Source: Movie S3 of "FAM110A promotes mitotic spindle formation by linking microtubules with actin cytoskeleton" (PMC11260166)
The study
The authors use cultured human RPE1 cells (hTERT-immortalised) to ask what FAM110A, a protein earlier found at spindle poles, does in dividing cells. They lower its level with siRNA and film live cells in mitosis.

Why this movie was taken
It is the FAM110A siRNA condition, to be compared with control siRNA cells. The cells stably express a shuttling actin chromobody (sAC-GFP), a fluorescent nanobody that reports filamentous actin; microtubules are labelled with the dye SiR-Tubulin (SiRTub). Left panel: SiRTub in grey. Middle: sAC-GFP in grey, displayed with very high contrast. Right: merge, SiRTub magenta and sAC-GFP green. Per the methods, a single confocal (Airyscan) plane was filmed, chosen where the nucleus is largest, every 25 s, starting about 1 min before nuclear envelope breakdown. The printed clock (min:s) runs from 00:00 to 18:20. Scale bar 10 µm.

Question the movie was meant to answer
When FAM110A is depleted, where and when do actin filaments and microtubules appear during early mitosis, and how are they arranged relative to each other?

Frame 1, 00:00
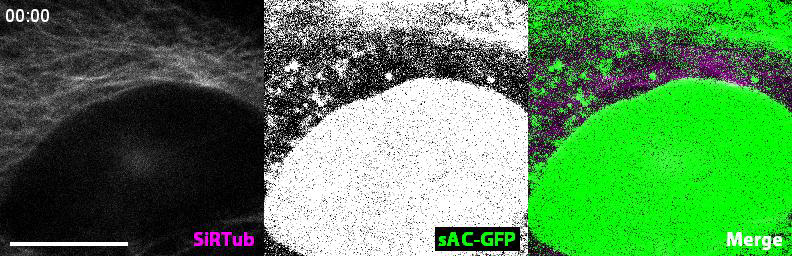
This RPE1 cell, depleted of FAM110A by siRNA, is in late prophase, with its nucleus still sealed. The nuclear envelope keeps tubulin out, so the nucleus is dark in SiRTub with a sharp border, while microtubules bundle and curve along its outer surface. A faint, blurred SiRTub glow over the nucleus is probably a centrosome aster above or below the single confocal plane.

The sAC-GFP chromobody shuttles between nucleus and cytoplasm, and here it fills the nucleus evenly up to the envelope. At this display contrast the nuclear signal is saturated, so it mostly reports the probe pool held inside and cannot be read as nuclear filaments. Outside, the microtubule-rich perinuclear zone is low in sAC-GFP except for scattered puncta, perhaps actin on vesicles, and signal rises again farther out, where actin-rich peripheral cytoplasm or cortex is likely.

When the envelope breaks down, tubulin and the probe should mix across the old boundary, and centrosomal microtubules can reach the chromosomes and build a spindle. In other cells, actin filaments also appear around centrosomes and spindles in mitosis. FAM110A was earlier found at spindle poles, so the experiment asks whether actin and microtubules still assemble and align normally without it; judging that needs the control siRNA cells.

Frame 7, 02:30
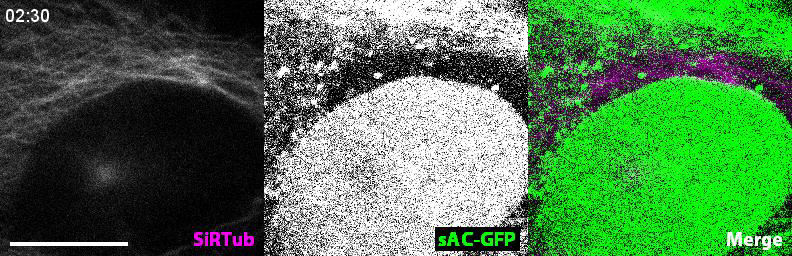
The nucleus loses a little of its visible chromobody pool while still keeping microtubules out. Nuclear sAC-GFP stays saturated until about 01:15, thins first near one end of the nucleus at 01:40, then drops throughout by 02:30, although its border remains. Bleaching alone is unlikely, because the outer cytoplasm does not dim in parallel. Early pore disassembly, which in other cells lets small proteins through before the membrane opens, is one possible cause. A small focus shift is as likely, because at 02:05 the aster also sharpens abruptly and the nuclear outline shrinks slightly. The grainy nuclear signal is falling probe concentration, not filaments.

The presumed centrosomal aster tightens into a brighter focus and moves about 3 µm across the nucleus. By 02:05 sAC-GFP is about a quarter lower there than elsewhere in the nucleus, so the centrosome may be pressing into the envelope and displacing nucleoplasm, probably under dynein pull. No actin accumulates at the aster yet, and perinuclear microtubules remain bundled along the nuclear edge.

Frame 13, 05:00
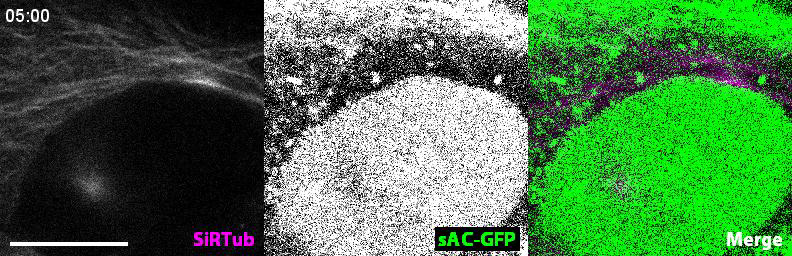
The nucleus remains a closed compartment at 05:00, so this cell is still in prophase, later than the nominal one minute before envelope breakdown. Tubulin polymer stays out, and sAC-GFP remains concentrated inside a sharp border, with little further loss since 02:30. That plateau does not fit an envelope that is steadily failing. A single cell cannot show whether FAM110A loss affects this timing.

The interphase microtubule array is thinning while the centrosome strengthens. Perinuclear microtubules still bundle along the nuclear edge, but their SiRTub signal falls by about a fifth in this interval as the aster brightens. In HeLa cells interphase microtubules are gradually taken apart in prophase while tubulin builds up at centrosomes [PMC5778756]; the same probably happens here, though bleaching could contribute.

The aster creeps another 1.5 µm, blurs around 03:45 to 04:10, then sharpens, probably as the centrosome moves in depth. The patch of low sAC-GFP travels with it, which supports a centrosome indenting the nucleus. No actin gathers there. Several cytoplasmic sAC-GFP puncta persist for minutes, so they are real structures, possibly actin-coated vesicles.

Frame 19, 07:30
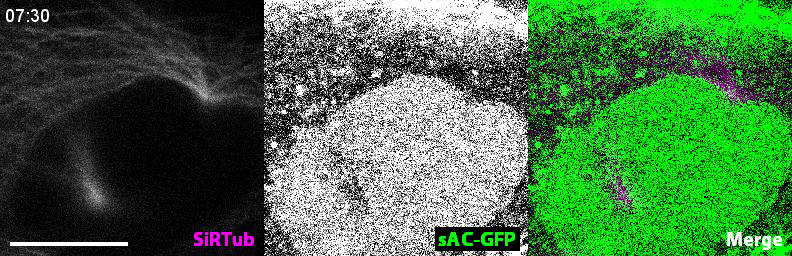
The envelope is now being deformed at two sites, probably by the two centrosomes. Microtubules that ran in bundles along the nuclear edge draw into a tight focus by about 06:15. The nucleus flattens beneath it, and by 07:30 both SiRTub and sAC-GFP show a notch with microtubules fanning out from its tip. This is probably the second centrosome, about 12.5 µm from the first in this plane. The perinuclear microtubules around the new focus keep thinning, to about two thirds of their 02:30 signal, as both foci brighten, so polymer is probably shifting toward the centrosomes.

The first aster lengthens into a streak of roughly 5 µm, matched by a narrow groove of low sAC-GFP, so its microtubules probably lie in a fold of the envelope. In other cells, dynein on the prophase envelope pulls it toward centrosomes, creasing and straining it before rupture.

Tubulin polymer is still excluded, so the envelope has not opened wide. Nuclear sAC-GFP falls slowly by about a tenth while the perinuclear cytoplasm rises and becomes grainier, which fits slow leak or export better than bleaching. Neither focus gathers visible actin.

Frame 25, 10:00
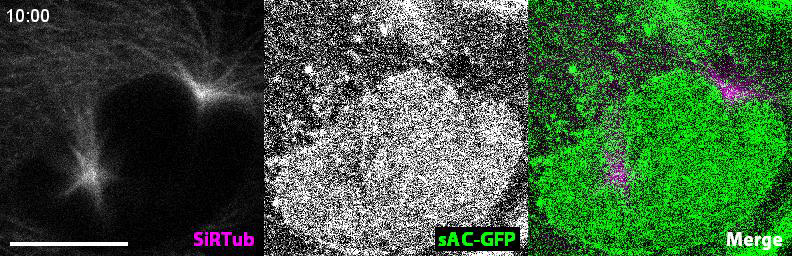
The first centrosome now organises a well-formed aster set deep in an envelope fold. Its streak resolves from about 08:20 into a star with short radial arms, fed by a broadening band of microtubules from the perinuclear cytoplasm. Stronger nucleation as the centrosome matures is likely, although movement into the focal plane could also sharpen it. After 09:10 the first aster moves back about 1.5 µm toward the second, which brightens; the two are just under 12 µm apart at 10:00. By then faint tubulin runs inward from the second centrosome's notch, giving the nucleus a lobed outline.

Microtubules remain excluded from the lobes, so the envelope has not opened wide. Nuclear sAC-GFP nevertheless falls clearly, especially after 09:10, and by 10:00 its border is fainter. The cytoplasm next to the nucleus does not dim, so bleaching alone cannot explain this; leakage of the small probe before the envelope opens is favoured. The bright outer actin-rich zone dims as well, probably because the cell starts to round and the plane cuts it differently.

Neither aster gathers sAC-GFP above the noise.

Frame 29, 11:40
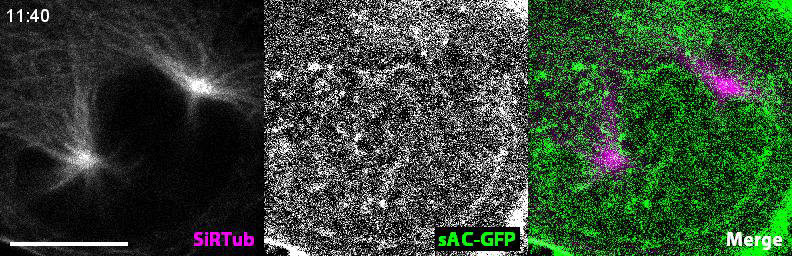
The nuclear envelope now loses its barrier function, so nuclear envelope breakdown is probably under way. The nucleus still holds more sAC-GFP than its surroundings at 10:25, but the difference shrinks by 10:50 and is nearly gone by 11:15. The cytoplasm beside the nucleus stays at about the same level while the nucleus empties, so bleaching cannot explain the fall; the probe probably disperses into the much larger cytoplasm.

As the soluble pool evens out, thin curved sAC-GFP lines emerge by 11:40 along parts of the old nuclear border. They are probably actin on the outer face of the envelope, where other human cells assemble an actomyosin network that stays on envelope remnants after breakdown [PMC6634967], though probe held around folded membrane is possible. A short, faint sAC-GFP streak also appears inside the former nucleus at 11:15, 3 to 4 µm from the first aster, where no microtubule bundle is visible. The saturated edge of the cell advances inward, consistent with rounding.

Both asters brighten, about 11.5 µm apart, and send short microtubules inward, yet most of the nuclear space lacks polymer. My earlier use of tubulin exclusion was too strict: SiRTub mainly lights up on microtubules, so free tubulin could enter unseen. Neither aster shows actin enrichment.

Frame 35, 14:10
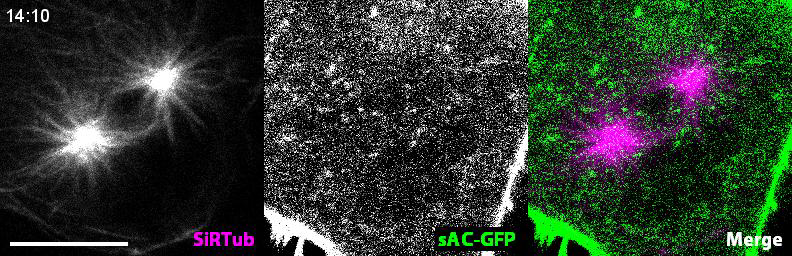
The cell has entered prometaphase: the asters grow into the former nuclear space and start joining into a spindle. Both have become bright cores by 12:30, and their lopsided arrays turn into radial stars, consistent with rising nucleation at maturing centrosomes. Inward microtubules lengthen from about 12:55, and by 14:10 a curved bundle bridges the poles around a dark pocket, possibly chromosomes. The poles close from about 11.5 to 8 µm in this plane. Inward-pulling motors such as dynein or HSET could do this once the envelope no longer holds the centrosomes, though tilting could contribute.

Actin appears briefly where that bridge forms. At 13:20 a curved sAC-GFP streak about 3.5 µm long, roughly twice as bright as its flanks, bounds the pocket where SiRTub shows no distinct bundle; by 13:45 microtubules lie within about half a micron of it. The streak fades by 14:10 to 14:35. This resembles actin filaments preceding microtubules in other cells [PMC6520610], so FAM110A siRNA has not removed such actin entirely, but probe in a gap between chromosomes could look similar.

The curved lines at the old nuclear border weaken after 12:05 and are lost by 14:10. The actin-rich cortex retracts, leaving retraction fibres. Neither aster gathers detectable actin.

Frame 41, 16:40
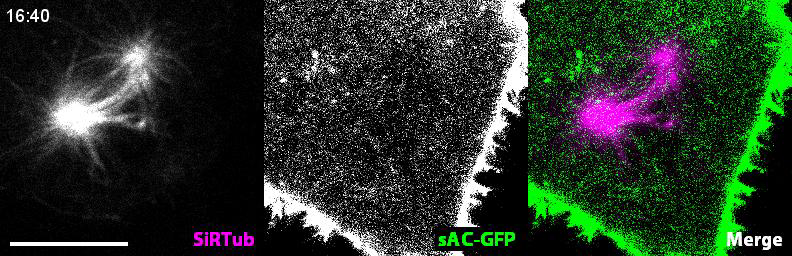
The prometaphase cell replaces its sprawling asters with a compact, bundled spindle. The curved microtubule bridge between the poles thickens into several strands, while long microtubules in the outer cytoplasm thin out almost completely by 16:15. Faster mitotic turnover could do this, as could dilution of free tubulin into the former nuclear space, which speeds this loss in HeLa cells [PMC5778756]. The poles close slowly, from about 8 to 7 µm in this plane. One pole dims and becomes diffuse from 15:25, more likely by tilting out of focus than by losing its microtubules.

A short, bright microtubule segment appears apart from the asters at 15:25, in the presumed chromosome area. By 15:50 a loop connects it to the brighter pole, and by 16:40 a straighter bundle ends there in a bright dot. This could be a chromosome-nucleated fibre being captured, or a bundle entering the plane.

Short actin streaks, about 2 µm long, show up below the brighter pole. One at 15:00 lies within half a micron of a thin microtubule fibre; one at 16:15, about three times as bright as its flanks, has no microtubules beside it. Neither pole and none of the thick bundles gathers detectable actin. Cortical actin keeps retracting 2 to 3 µm as the cell rounds, leaving spiky retraction fibres.

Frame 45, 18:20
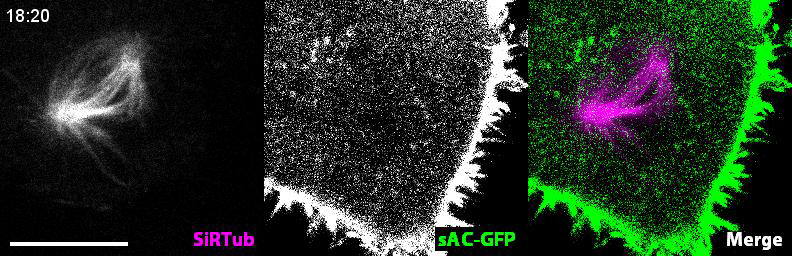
The prometaphase cell organises its microtubules into a lopsided but recognisable bipolar spindle. Pole separation levels off at about 7 µm, so inward and outward forces may now be nearly balanced, though depth is unseen and the dimmer pole is diffuse. The bundle that ended in a bright dot extends toward the second pole by 17:05, and by 17:30 strands link both poles. By 18:20 they have merged into bowed bundles, which supports incorporation of that fibre, whether it was nucleated at chromosomes or entered from another plane. The brighter aster loses its dense halo as bundles sharpen, fitting a shift from astral to spindle microtubules, although focus or bleaching could contribute. Thin fibres from this pole lengthen to about 7 µm into the presumed chromosome area, so capture is probably unfinished.

Actin is nearly absent from this spindle but not wholly. At 17:30 one short sAC-GFP streak lies along one of the thin fibres, within about 0.2 µm; none is detectable at the poles or along the thick bundles. Cytoplasmic puncta persist to one side of the spindle. The cortex retracts more slowly, by about 1 µm or less, leaving retraction fibres. A bipolar spindle therefore forms despite FAM110A siRNA, with only brief, sparse actin beside it.

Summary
In a dividing cell, centrosomes nucleate microtubules while the nuclear envelope keeps them from the chromosomes; once the envelope fails, they build a spindle, and cortical actin remodels as the cell rounds. In this FAM110A siRNA cell, prophase lasts about 11 min of the movie. Perinuclear microtubules thin by about a third by 07:30 while two asters strengthen; by 07:30 to 10:00 these lie about 12 µm apart and indent the nucleus, probably through dynein pulling on the envelope. Nuclear sAC-GFP dips slightly after 01:40, holds, then falls from about 07:00. It drops to the cytoplasmic level between 10:25 and 11:40, the best sign of envelope breakdown, and faint curved sAC-GFP lines mark the old border by 11:40. Both asters are bright by 12:30 and grow inward; by 14:10 microtubules bridge them, following a path where a brief actin streak lay at 13:20. The poles close to about 7 µm while outer cytoplasmic microtubules thin out by 16:15. By 18:20 bowed bundles form a lopsided bipolar spindle, still in prometaphase, and the retracting cortex leaves retraction fibres.

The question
Microtubules are clear: bundled along the nucleus at 00:00 to 05:00, in two asters by 10:00, bridging the poles at 14:10 and bundled into a spindle at 18:20. Actin is sparse. It appears in cytoplasmic puncta, briefly in curved lines at the old nuclear border around 11:40, in short transient streaks inside the former nucleus (11:15, 13:20, 15:00, 16:15 and 17:30), and strongly at the cortex and retraction fibres. The 13:20 streak precedes a microtubule bundle along nearly the same path by about 25 s; the 15:00 and 17:30 streaks lie beside thin fibres, while the 16:15 one has no microtubules beside it. Asters and thick bundles show no sAC-GFP enrichment. In the paper's control siRNA cell (Movie S2), by contrast, nuclear emptying is followed by a bright perinuclear rim, spikes of actin around an aster and long actin lines along the microtubules that join the poles. Depletion in this cell therefore goes with weaker, shorter and less organised spindle actin, not its complete absence. That is one cell per condition, with different display settings, and before breakdown the saturated probe pool hides nuclear actin.

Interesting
1. A curved actin streak at 13:20 lies where a microtubule bundle appears at 13:45, and both fit one path around a dark pocket. Residual actin may still guide microtubules, as filaments that precede kinetochore fibres suggest in other cells [PMC6520610]; a probe-filled gap between chromosomes is the main alternative. Confidence is low to moderate. Many depleted and control cells with a chromosome marker, an actin-nonbinding probe and Arp2/3 inhibition would test this.

2. Curved sAC-GFP lines outline parts of the old nuclear border around 11:40 and are gone by 14:10. They may be the perinuclear actomyosin network that helps gather chromosomes in other human cells [PMC6634967], or probe caught around membrane remnants. Confidence is moderate, because control cells show a brighter rim at the same stage. Filming with lamin and chromosome markers and brief latrunculin treatment would test this.

3. The poles move together after breakdown, from about 11.5 to 7 µm, and the spindle ends lopsided. Inward motors may outweigh Eg5 once the envelope no longer holds the centrosomes; tilting is the main alternative. Confidence is moderate for the in-plane approach, low for its cause. Three-dimensional centrosome tracking in control, depleted and rescued cells, with HSET or dynein inhibition, would decide.

